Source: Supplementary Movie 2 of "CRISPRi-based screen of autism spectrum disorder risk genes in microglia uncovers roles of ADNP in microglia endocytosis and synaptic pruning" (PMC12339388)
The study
The authors grow microglia made from human iPSCs (iTF-Microglia) together with neurons made from human iPSCs (iNeurons). They set up a fluorescence assay for how microglia handle synaptic material from neurons, then use it in CRISPRi knockdown screens of autism risk genes.

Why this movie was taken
It is part of the basic description of the coculture assay, before any gene screen; no drug or knockdown is mentioned for it. The neurons express the presynaptic protein synaptophysin fused to Gamillus, an acid-tolerant green fluorescent protein (green); some of this label is also found in neuronal cell bodies. The microglia express a membrane marker, Lck-mApple (gray). Single panel, live time-lapse. In this coculture, microglia are added to day-14 neurons and experiments follow after three days. The movie has 31 frames; frame interval, total duration and scale are not given. The file has no descriptive caption, so its match to this experiment is inferred from the text and the colours.

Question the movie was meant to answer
How do the microglia and the green-labelled neuronal material behave relative to each other over time?

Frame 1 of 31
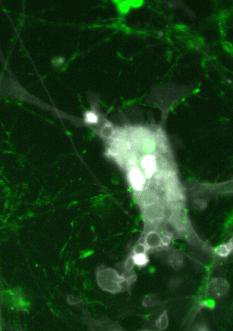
Microglia are the brain's resident phagocytes. They survey neurites with motile processes, wrap targets in actin-driven membrane cups, and pass the cargo from phagosomes to acidic lysosomes. Here an iPSC-derived microglia sits in a mesh of iNeuron neurites studded with synaptophysin-Gamillus, which marks presynaptic vesicle clusters but also some material from cell bodies. Because Gamillus tolerates acid, swallowed material should stay visible inside lysosomes until proteases degrade it. The movie can therefore ask whether the microglia merely touches this material, takes it up, or carries and breaks it down.

The cell already looks like an active engulfer. Its thick body sends out several processes, some ending in thin sheets that lie against labelled neurites. Lck-mApple outlines round, dark-centred vacuoles at the base of one process, probably macropinosomes or phagosomes, since this plasma-membrane marker is carried inward with engulfed membrane. Their lumens hold little obvious Gamillus, so they may be mostly fluid. A rounded Gamillus-positive patch within the cell body may be earlier cargo, although overlap with neurites above or below can't be excluded. The two very bright compact bodies beside it could be membrane-rich late compartments; similar bodies out on the processes could equally be surface membrane packed into tight folds. A free Gamillus-labelled particle lies just beside the vacuolated process, a possible target, but no uptake can be claimed from one frame.

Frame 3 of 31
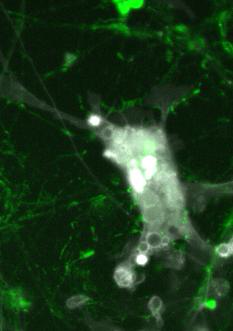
The microglia is folding its membrane at the tip of the vacuolated process. The broad, thin-walled lamella there draws in by the next frame and becomes a compact, brighter, creased ball beside the process, with round outlines inside it. Rac- and PI3K-driven actin ruffles that curl and close into macropinosomes would look like this. Lck-mApple probably brightens because the same membrane is now stacked in folds, not because more is made. A collapsing phagocytic cup is possible, but no clear Gamillus-labelled cargo sits inside. A thin curved ruffle also rises beside the upper process, so membrane activity isn't confined to one end.

The established vacuoles persist, and a dark, unlabelled one becomes clear near the base of the lower right process, probably fluid-filled. The free Gamillus particle drifts away from the process, then nearly vanishes without visibly entering the cell; it more likely left the focal plane than was engulfed. So far the movie shows vigorous membrane sampling, not demonstrated synaptic uptake.

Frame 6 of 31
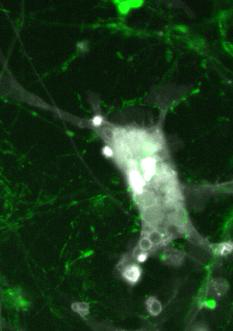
The microglia is now processing the membrane and fluid it has gathered. At the process tip, the creased ball contracts over successive frames into a smaller, brighter, rounder body and draws closer to the process. Actomyosin contraction or closure of folded ruffles could do this, though sealing off from the medium isn't shown.

The vacuoles behind it remodel too: the largest shrinks, its neighbour toward the tip grows, and the small one on the other side loses its clean ring and becomes a cluster of tiny profiles. New macropinosomes commonly shrink by exporting ions and water and retrieving membrane in tubules, and grow by fusing; either probably contributes here, along with shifts in focus.

A Gamillus particle, probably the one that faded earlier, reappears against the process edge and then sits outside it, supporting focal drift over engulfment. Labelled neurites along the upper lamella stay in place, so contact there hasn't led to visible removal.

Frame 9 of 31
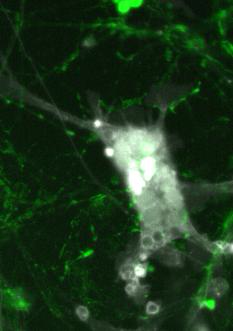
The microglia has started a second round of ruffling at the process tip, which suggests repeated membrane sampling rather than a single engulfment. Thin looping folds spread beyond the compact ball, then curl within a few frames into a cluster of ring-like profiles, while a fainter veil extends farther out. Rac-driven actin polymerisation probably pushes out these folds, and some may close into macropinosomes, though the rings could also be open cups seen edge-on.

The bright compact bodies out on the processes are being taken apart. The older ball shrinks and moves toward the process, the small body behind it has almost gone, and the one at the base of the upper process is down to about 40% of its first area. A similar body that grew on the cell's flank over the first six frames now shrinks too. The nearby vacuoles stay sharp, so unfolding or recycling of stacked membrane explains this better than a focus change. Beyond the tip, Lck-mApple loops, probably from another microglia, have rounded into small rings, so this behaviour isn't unique to one cell.

The Gamillus particle moves along the process until it touches the ball. That is contact, not uptake: no microglial membrane clearly encloses it. The two neighbouring vacuoles persist at fairly steady size, without clear Gamillus-positive cargo, and neurites along the upper lamella remain in place.

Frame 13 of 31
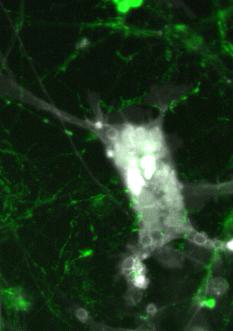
The microglia now appears to engulf the Gamillus particle, the first event here that looks like uptake of neuronal material. The particle first overlaps the bright ball while a thin membrane arc sweeps out beside and below it. The folds then draw together with the Gamillus signal in their middle, and the whole cluster compacts and elongates with the signal still inside. Actin-driven cup extension followed by contraction probably explains this sequence. The particle moving together with the membrane favours capture over chance overlap, but a sealed phagosome isn't resolved, and the Gamillus signal alone can't identify it as a synapse rather than cell-body debris. A new faint veil already extends beyond the cluster.

In the lower right process, a vacuole rounds up near the crossing neurite and moves steadily toward the cell body, probably by dynein along microtubules. Its lumen lacks clear Gamillus, so it more likely carries fluid than labelled cargo. Beyond that neurite, another compact bright body grows, so membrane is being folded at this end too.

Inside the cell body, the round Gamillus patch present from the start has gained about 30% in Lck-mApple since then, against about 10% in the cytoplasm around it. That favours a real compartment gathering membrane over a neurite crossing above or below, though a focus shift could contribute.

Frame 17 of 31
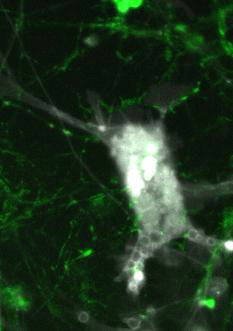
The microglia is drawing captured membrane and cargo a short way back toward its body, which strengthens the case for uptake: the bright ball and the Gamillus signal retreat together by about half a particle width. The faint veil beyond the ball folds into pointed ruffles, rounds into a small creased body, then pulls up against the ball: a third ruffle-and-collapse cycle at this tip. The Gamillus signal stays within the cluster throughout, spread into an uneven patch among ring-like vacuoles. No single vacuole clearly encloses it, and the image is too coarse to say whether the cargo is being divided or is only crossed by membrane folds.

A large ring beside the cargo sharpens, then by the last frame gives way to a chain of small vacuoles leading toward the cell body. It probably moved inward and shrank, as maturing macropinosomes do, but it can't be tracked with certainty. In the lower right process, the travelling vacuole also shrinks as it nears the cell body, and a second ring appears behind it near the crossing neurite, so inward traffic there is repeated, while the compact bright body beyond that neurite keeps growing. That neurite stays intact, as do those along the upper lamella.

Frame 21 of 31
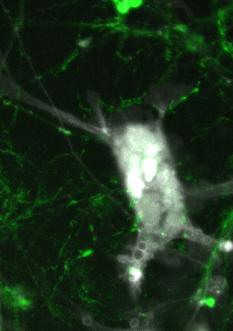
The microglia is holding its Gamillus cargo at the process tip while vacuoles around it keep remodelling. The Gamillus signal gathers into a patch pressed against the bright ball and pauses there, while the ball itself shifts only slightly inward. The signal still keeps company with the membrane cluster, which supports capture, but a sealed phagosome or delivery to lysosomes isn't shown.

The small creased body merges into the ball. Behind it, the chain of vacuoles becomes clear and dark, then appears to go from three to two: the two nearest the cargo give way to one larger vacuole, while the one nearest the cell body persists. Homotypic macropinosome fusion is a likely cause, though a focus shift could hide one. The older vacuoles at the process base fade, perhaps by shrinking.

Ruffling continues: a fold rises from the side of the process and curls into a lobed knob, while a new veil extends beyond the ball. The compact bright bodies beyond the crossing neurite and at the base of the upper process both shrink, the latter almost to nothing, so stacked membrane is being unfolded or recycled across the cell. Small rings persist in the lower right process, and its crossing neurite remains intact.

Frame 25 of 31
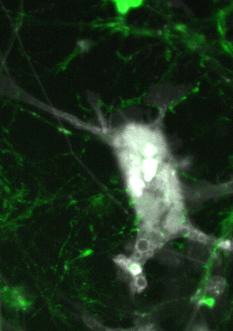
The microglia fuses two of its vacuoles, the clearest fusion in the movie so far. The two dark vacuoles at the process base touch for several frames, give way to one elongated compartment, and then round up into a single larger vacuole. Its diameter matches what their volumes would give if added together, as expected for two fluid-filled compartments that merge without losing content. An elongated intermediate relaxing under membrane tension is what homotypic macropinosome fusion should produce, probably through Rab5 tethering and SNAREs, and it makes my earlier three-to-two fusion more plausible. The merged lumen has no clear Gamillus, so fluid remains its likeliest content.

New vacuoles probably form at the same time. At the tip, the veil beyond the bright ball curls into a loop and tightens into a dark-centred ring, although sealing isn't resolved. The side knob opens into a broad fold and then collapses, while a ruffle on the opposite flank of the cell body rises, rounds up and shrinks away, leaving no obvious vacuole.

The Gamillus cargo shows only as a rim on the ball, whose Lck-mApple saturates the display here, so its brightness can't be judged. No Gamillus is seen entering the fused vacuole. Neighbouring labelled neurites remain in place.

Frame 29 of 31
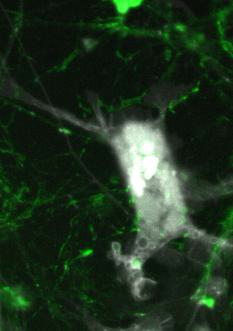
The microglia is opening new membrane cups at the process tip while its Gamillus cargo edges slightly closer to the cell body. Beside the cargo, the side knob re-extends as a thin loop, swings upward and swells into a round, stalked profile, which then shrinks to little more than half its width within one frame. That could be a cup closing into a macropinosome, but the stalk and quick collapse also fit a ruffle that folds back without sealing. Beyond the cargo, a wavy fold grows out and curves into a broad cup, still open. The dark-centred ring there shrinks and loses its outline, so my suggestion that it was a new vacuole remains unproven.

The bright ball loses most of its Lck-mApple signal, uncovering the Gamillus patch it had masked. The patch is at least as bright as the free particle was before contact, so no loss to degradation is detectable. The compact body beyond the crossing neurite disappears as well. Stacked membrane is probably being unfolded or recycled at both sites. The fused vacuole gradually shrinks, consistent with water export and membrane retrieval. Neighbouring neurites remain in place.

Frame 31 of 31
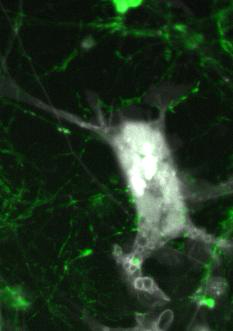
The microglia closes the broad cup at its process tip, the clearest cup-to-vacuole sequence in the movie. The open fold curls into a lobed loop, then resolves into two adjoining, sharply outlined rings with dark lumens. Actin-driven closure of the cup rim probably made a pair of macropinosomes, or one divided by a membrane fold; in macrophages, one ruffling area often yields several (PMC8355319). Sealing still isn't proven, since in those cells rounded ruffles can collapse back unsealed when PI3K is blocked (PMC8355319). Neither lumen holds clear Gamillus, so they probably contain fluid. A pointed veil already extends beyond them, and a Lck-mApple-labelled process nearby, possibly another microglia's, raises a large loop.

The stalked side profile dims and crumples, favouring a ruffle that folded back. The earlier fused vacuole shrinks and loses contrast, while small rings sharpen around the Gamillus cargo. The cargo is as bright as the free particle was, and since capture it has moved only about two particle widths toward the cell body.

By the end, this microglia has probably captured one Gamillus-positive particle amid much more frequent, apparently fluid-filled vacuole formation. The movie doesn't show lysosomal delivery, degradation or removal of synapses from intact neurites.

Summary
Microglia sample their surroundings with actin-driven ruffles and cups that close into fluid-filled macropinosomes or, around particles, phagosomes. Lck-mApple follows this membrane, while acid-tolerant synaptophysin-Gamillus should keep neuronal cargo visible after uptake. Times are frame numbers because the interval is unknown.

The main microglia stayed in place and repeatedly ruffled at one process tip. A lamella collapsed into a bright, creased ball (1–6), and further folds followed (7–17). A Gamillus particle drifted beside the process, touched the ball around frame 9 and was probably captured over frames 10–13. It then moved with the membrane cluster, about two particle widths toward the cell body by frame 31, and ended as bright as before contact.

Bright compact bodies like the ball formed or sat at several sites on the cell's edge, then shrank away over many frames, as folded membrane that is later unfolded or recycled would. Apparently fluid-filled vacuoles moved inward along the lower right process (11–17), fused near the tip process's base with their volumes adding up (22–25), and shrank (25–31). A broad cup resolved into two ring-like compartments at the end (29–31). Labelled neurites along the upper lamella largely persisted, so lasting contact did not cause visible removal.

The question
The movie answers this partly. The microglia is highly motile at its edges, whereas most labelled neurites stay put. One free Gamillus particle went from drifting nearby (1–8), to contact (9), to moving with microglial membrane (10–17), to slow retention in the process (18–31). That sequence supports capture, but no sealed phagosome is resolved; in another movie of this study, Gamillus clearly fills a ring-bounded vacuole that travels to the cell body. The particle could be synaptic material or cell-body debris, and no intact neurite is seen losing a synapse. A Gamillus patch in the cell body from frame 1 may be earlier cargo, but overlap isn't excluded. Lysosomal delivery and degradation aren't shown, and one cell gives no uptake rate.

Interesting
1. The microglia makes many vacuoles without obvious Gamillus (1–31), suggesting that fluid uptake far outpaces neuronal cargo capture. A neighbouring Lck-mApple-labelled cell also folds loops into rings (2–10). I'm fairly confident about the imbalance, less so about macropinocytosis. Fluorescent dextran, with and without EIPA or PI3K inhibition, would test it.

2. The captured Gamillus moves only about two particle widths (11–31) while apparently empty vacuoles travel, fuse and shrink. Cargo may mature or move more slowly than fluid compartments, or may simply be stuck to the surface. My confidence is moderate for the slow movement and low for the cause. Quenching extracellular Gamillus and imaging Rab5, Rab7 and LAMP1 reporters in 3D would separate these.

3. The Gamillus patch in the cell body gains about 30% in Lck-mApple by frame 13, against about 10% around it, then nears saturation and stays beside the bright compact bodies. Older cargo may be joining membrane-rich late compartments. My confidence is low, because focus could mimic this and saturation hides any Gamillus loss. Unsaturated z-stacks with a lysosomal marker, with and without bafilomycin, would test delivery and breakdown.

